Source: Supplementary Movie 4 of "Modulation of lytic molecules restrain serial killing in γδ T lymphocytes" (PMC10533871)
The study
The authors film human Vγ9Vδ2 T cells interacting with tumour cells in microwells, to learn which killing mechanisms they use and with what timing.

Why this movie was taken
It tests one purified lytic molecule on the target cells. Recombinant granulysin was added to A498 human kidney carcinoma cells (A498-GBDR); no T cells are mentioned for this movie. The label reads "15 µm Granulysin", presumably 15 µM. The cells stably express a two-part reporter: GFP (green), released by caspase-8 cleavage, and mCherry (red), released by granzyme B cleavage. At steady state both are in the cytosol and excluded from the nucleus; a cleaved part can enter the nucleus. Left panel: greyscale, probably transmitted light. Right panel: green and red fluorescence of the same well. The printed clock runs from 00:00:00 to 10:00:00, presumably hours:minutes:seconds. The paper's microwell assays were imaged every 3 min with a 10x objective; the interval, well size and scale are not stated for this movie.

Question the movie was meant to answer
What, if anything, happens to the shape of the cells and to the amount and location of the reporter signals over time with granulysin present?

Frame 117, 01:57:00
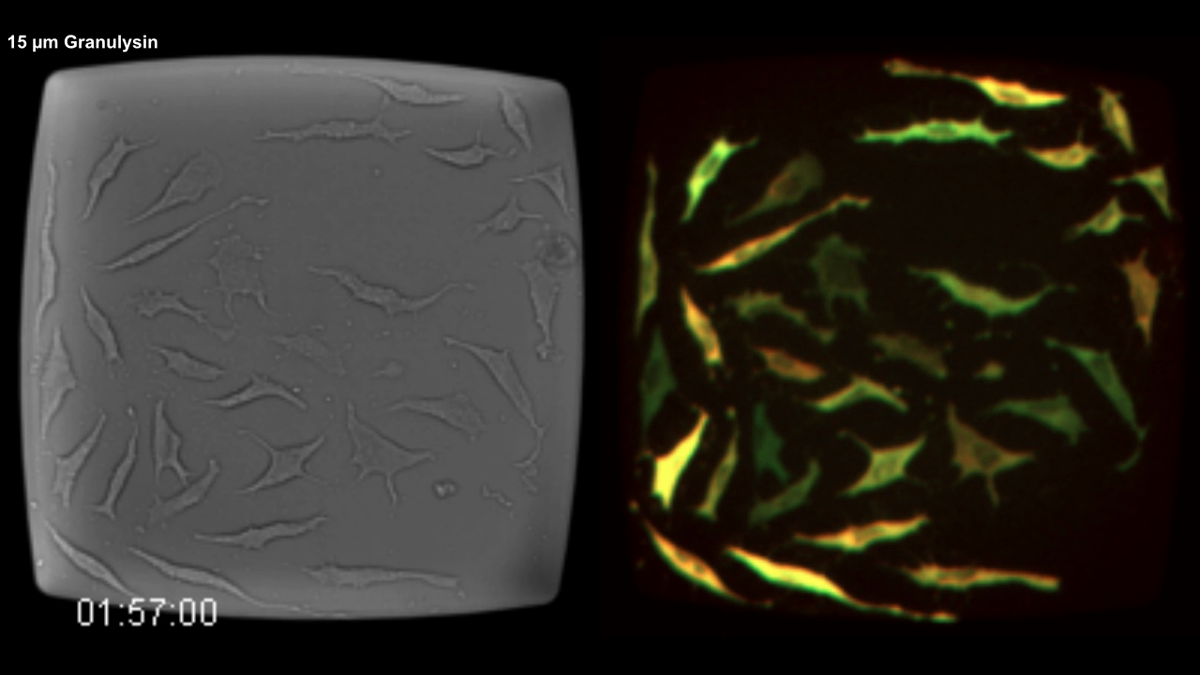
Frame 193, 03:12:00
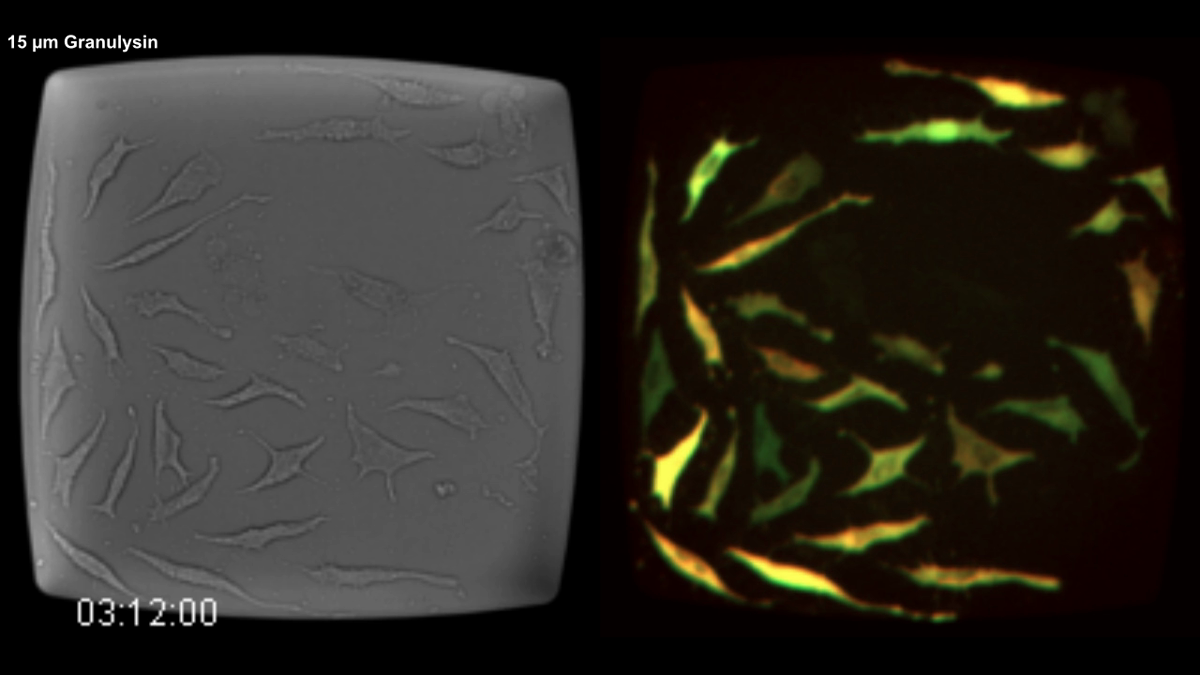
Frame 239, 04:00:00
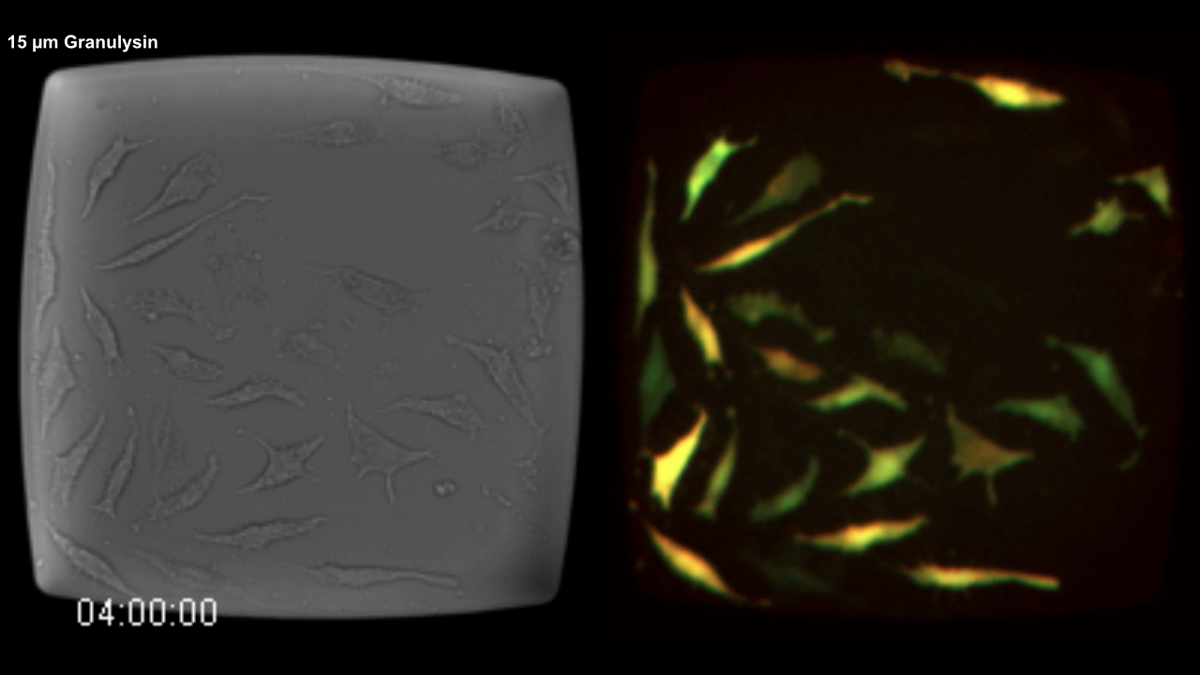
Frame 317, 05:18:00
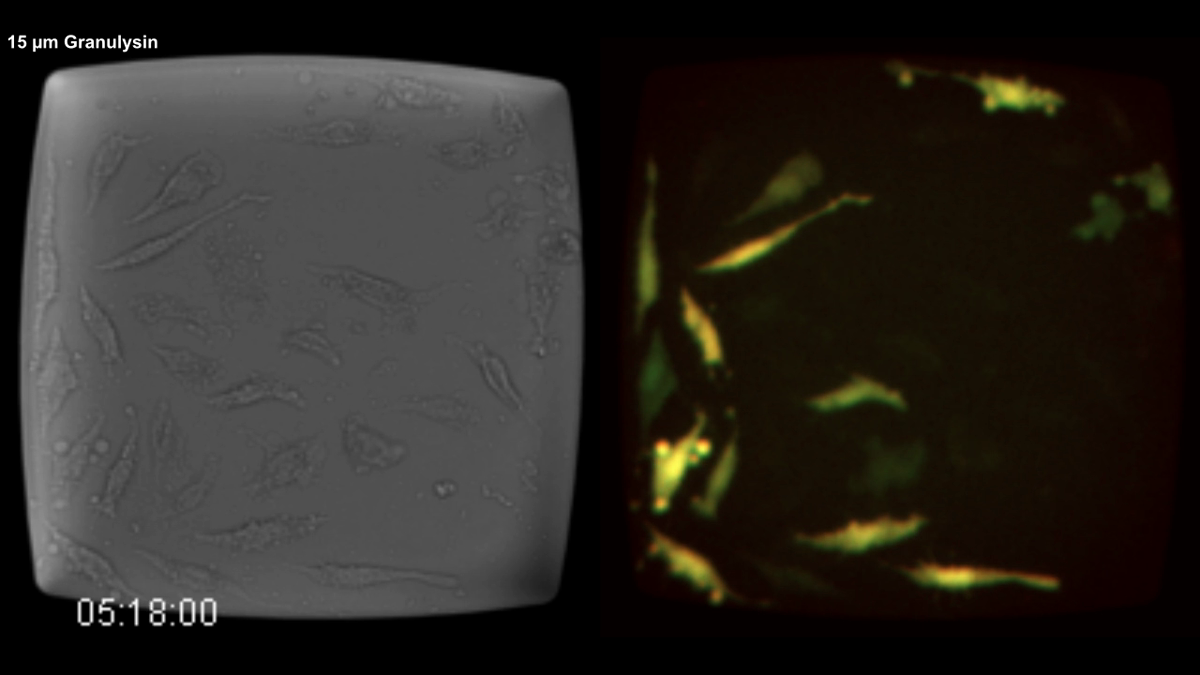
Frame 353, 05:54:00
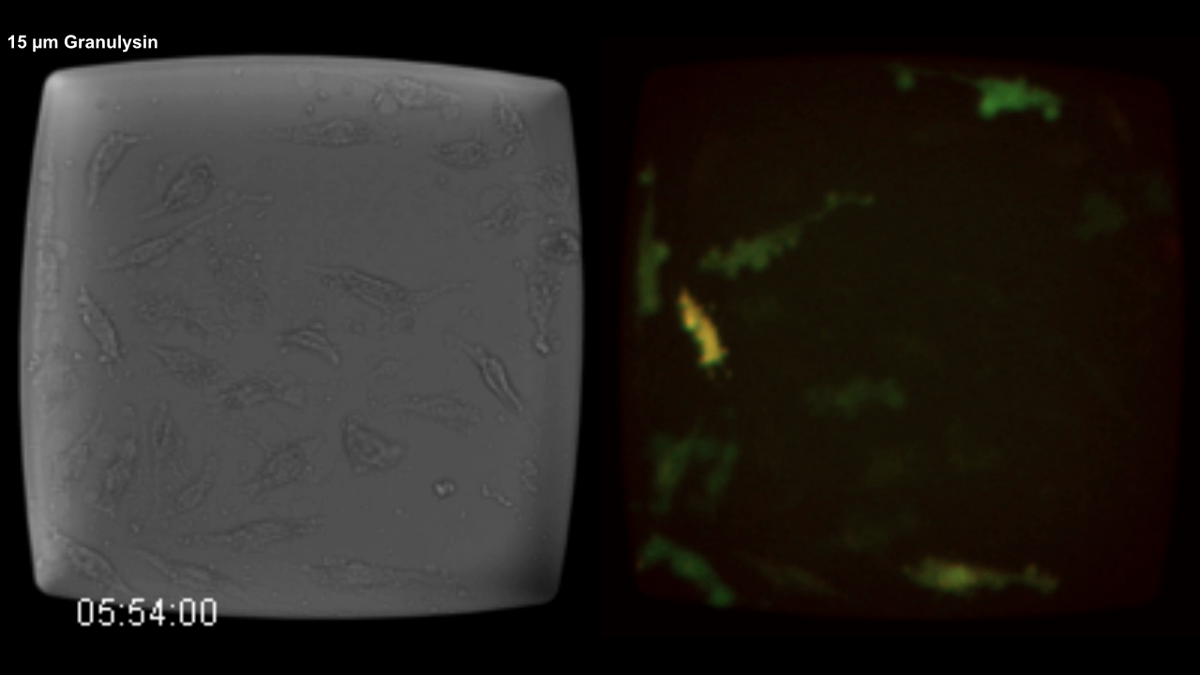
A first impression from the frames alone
The nuclear barrier to GFP and mCherry fails well before the plasma membrane. Frames: dark nuclei fill with both proteins from about 01:48 and mostly by 04:00, while outline and total signal hold. The lower star-shaped cell fills near 03:36 and empties only at about 05:06-05:18. Knowledge: the two proteins have different cleavage sites, and neither T cells nor granzyme B were described for this well. Inference: granulysin, or the injury it starts, disables nuclear exclusion as a distinct step, through envelope leak, failed energy-dependent export, or a protease cutting both linkers. It also means nuclear entry of this reporter is not by itself proof of caspase-8 or granzyme B activity.

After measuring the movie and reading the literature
Nuclei fill about an hour before cells burst
In one well of tumour cells given granulysin, all 17 cells that could be measured let two normally excluded fluorescent proteins into the nucleus within minutes and then held their contents for roughly another hour before bursting; the paper already reports the nuclear entry, but not its timing, and its explanation, nuclear envelope rupture, is not tested.

Untested first: there is no vehicle well, uncleavable reporter, NLS-tagged protein or large tracer, so neither granulysin as cause nor any mechanism is shown. This is one well and 17 selected cells.

Does the nucleus stop excluding two reporter proteins before the cell membrane fails? In 17 of 17 measured cells, yes. Nuclei are dark holes early on and then fill. Half-filling comes at a median of 197 min and half-loss of cell fluorescence at 285 min, a lag of 62 min (36-202). The rise takes about 10 min; green and red come within 4 min of each other in 15 of 17 cells. Total signal is unchanged to within 7% in 16 of 17. The first reader's times for the lower star cell are right (03:35 and 05:11).

Some measurements sit badly. Signal in the ring around the nucleus does not fall, as redistribution predicts, perhaps because of blur. The ratio misses the dark nucleus in three cells and creeps up before the step. Brightfield contrast falls across the fill in 16 of 17 cells, so the step is not clearly silent. ROIs were drawn from the change itself. Still, a step at a different time in each cell, hours after the main contraction, is hard to make by focus alone.

Elsewhere, 12 usable points in surviving Movie 7 cells stay dark, T-cell kills in Movies 1A and 1B are dominated by one colour, and one double-positive event exists (Movie 3A).

The paper already reports nuclear entry and names it nuclear envelope rupture. It gives no timing or counts that I found. The name goes beyond the data: each reporter is a separate small protein held out by an export signal, and the free protein crosses passively in about a minute. Stopping export would be enough. Rupture or leakier pores remain possible. Cleavage of both linkers is less likely, since death-receptor apoptosis virtually spares the VGPD reporter in HeLa cells, but granulysin does act through mitochondrial apoptosis in Jurkat cells. Early, caspase-independent nuclear leakiness is known in general.

Two points are worth a specialist's note. Double nuclear staining with this reporter may not always mean protease activity; single-colour entry is not undermined. And the paper likens granulysin death to a T-cell mechanism with no clear nuclear signal, while all 17 measured nuclei here filled; lethal perforin, in contrast, lysed cells without nuclear signal.

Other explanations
1. True envelope rupture (authors' reading), 0.25. For: both colours, no recovery. Against: not required for proteins of ~30 kDa; established knowledge is that interphase ruptures usually reseal. Not directly tested.
2. Cleavage of both linkers, 0.2. For: granulysin triggers apoptosis; the authors treat Movie 3A as double cleavage. Against: in CD95L-treated HeLa cells the caspase-8 reporter is cut and NES-VGPD-mCherry virtually not; near-coincidence in 15/17. B and F, with red first, do not fit caspase-8 first but do not exclude another protease.
3. Optical artefact (focus, shrinkage, cytosol above the nucleus), 0.05. For: slow ratio creep, unchanged ring signal, falling brightfield contrast. Against: cell-specific steps at 123-243 min, long after main contraction (~50 min).
4. Colour bleed-through (bears only on 'both colours'). Against: colours separate in Movie 1A (red 0.39 to 0.79, green 0.34 to 0.44) and 1B (green 0.32 to 1.41, red 0.18 to 0.51). In 1B red also rises, and displays are scaled differently, so weak-colour cells remain uncertain.
5. Vehicle, light or medium damage instead of granulysin: not excluded. Movie 7 cells survive 16 h, but in another experiment.

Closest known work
Nearest: PMC10533871 (source, opened): same movie, same nuclear entry, read as rupture. What is left as new: the order, the ~62 min lag and near-simultaneity in 17 cells of one well, and the point that rupture is not required.
PMC6092488 (opened): reporter design; passive crossing in ~1 min; VGPD reporter virtually uncut in CD95L apoptosis. No granulysin in the passages read.
PMC7184752 (opened): review; nuclear leakiness early in apoptosis, including caspase-independent influx of large proteins and Ran redistribution. Same general phenomenon.
PMC9369117 (opened): granulysin kills Jurkat cells through Bax/Bak; no nuclear barrier readout in the passages read.
PMC4810119 (not opened, abstract): NES export uses CRM1 and the RanGTP/RanGDP gradient.

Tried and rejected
- Focus or contraction as main cause: unlikely on timing.
- A synchronous well-wide event: rejected, fills spread over 2 h; no significant gradient in x (rho -0.38, p 0.13) or y (rho 0.43, p 0.08).
- A fixed fill-to-lysis clock: early fillers tend to lyse early (rho 0.64, p 0.005), but the lag varies 36-202 min (fill-lag p 0.30).
- Kinetics to tell rupture from export failure: not decisive at 3 min sampling.
- Two of 14 hand-placed Movie 7 points gave impossible or out-of-family ratios (negative; about 1.6) and were dropped as probably misplaced; the second was not re-checked.
- Not run: far-cytosol mass balance, the same ROI method at sham times, and blind ROIs.

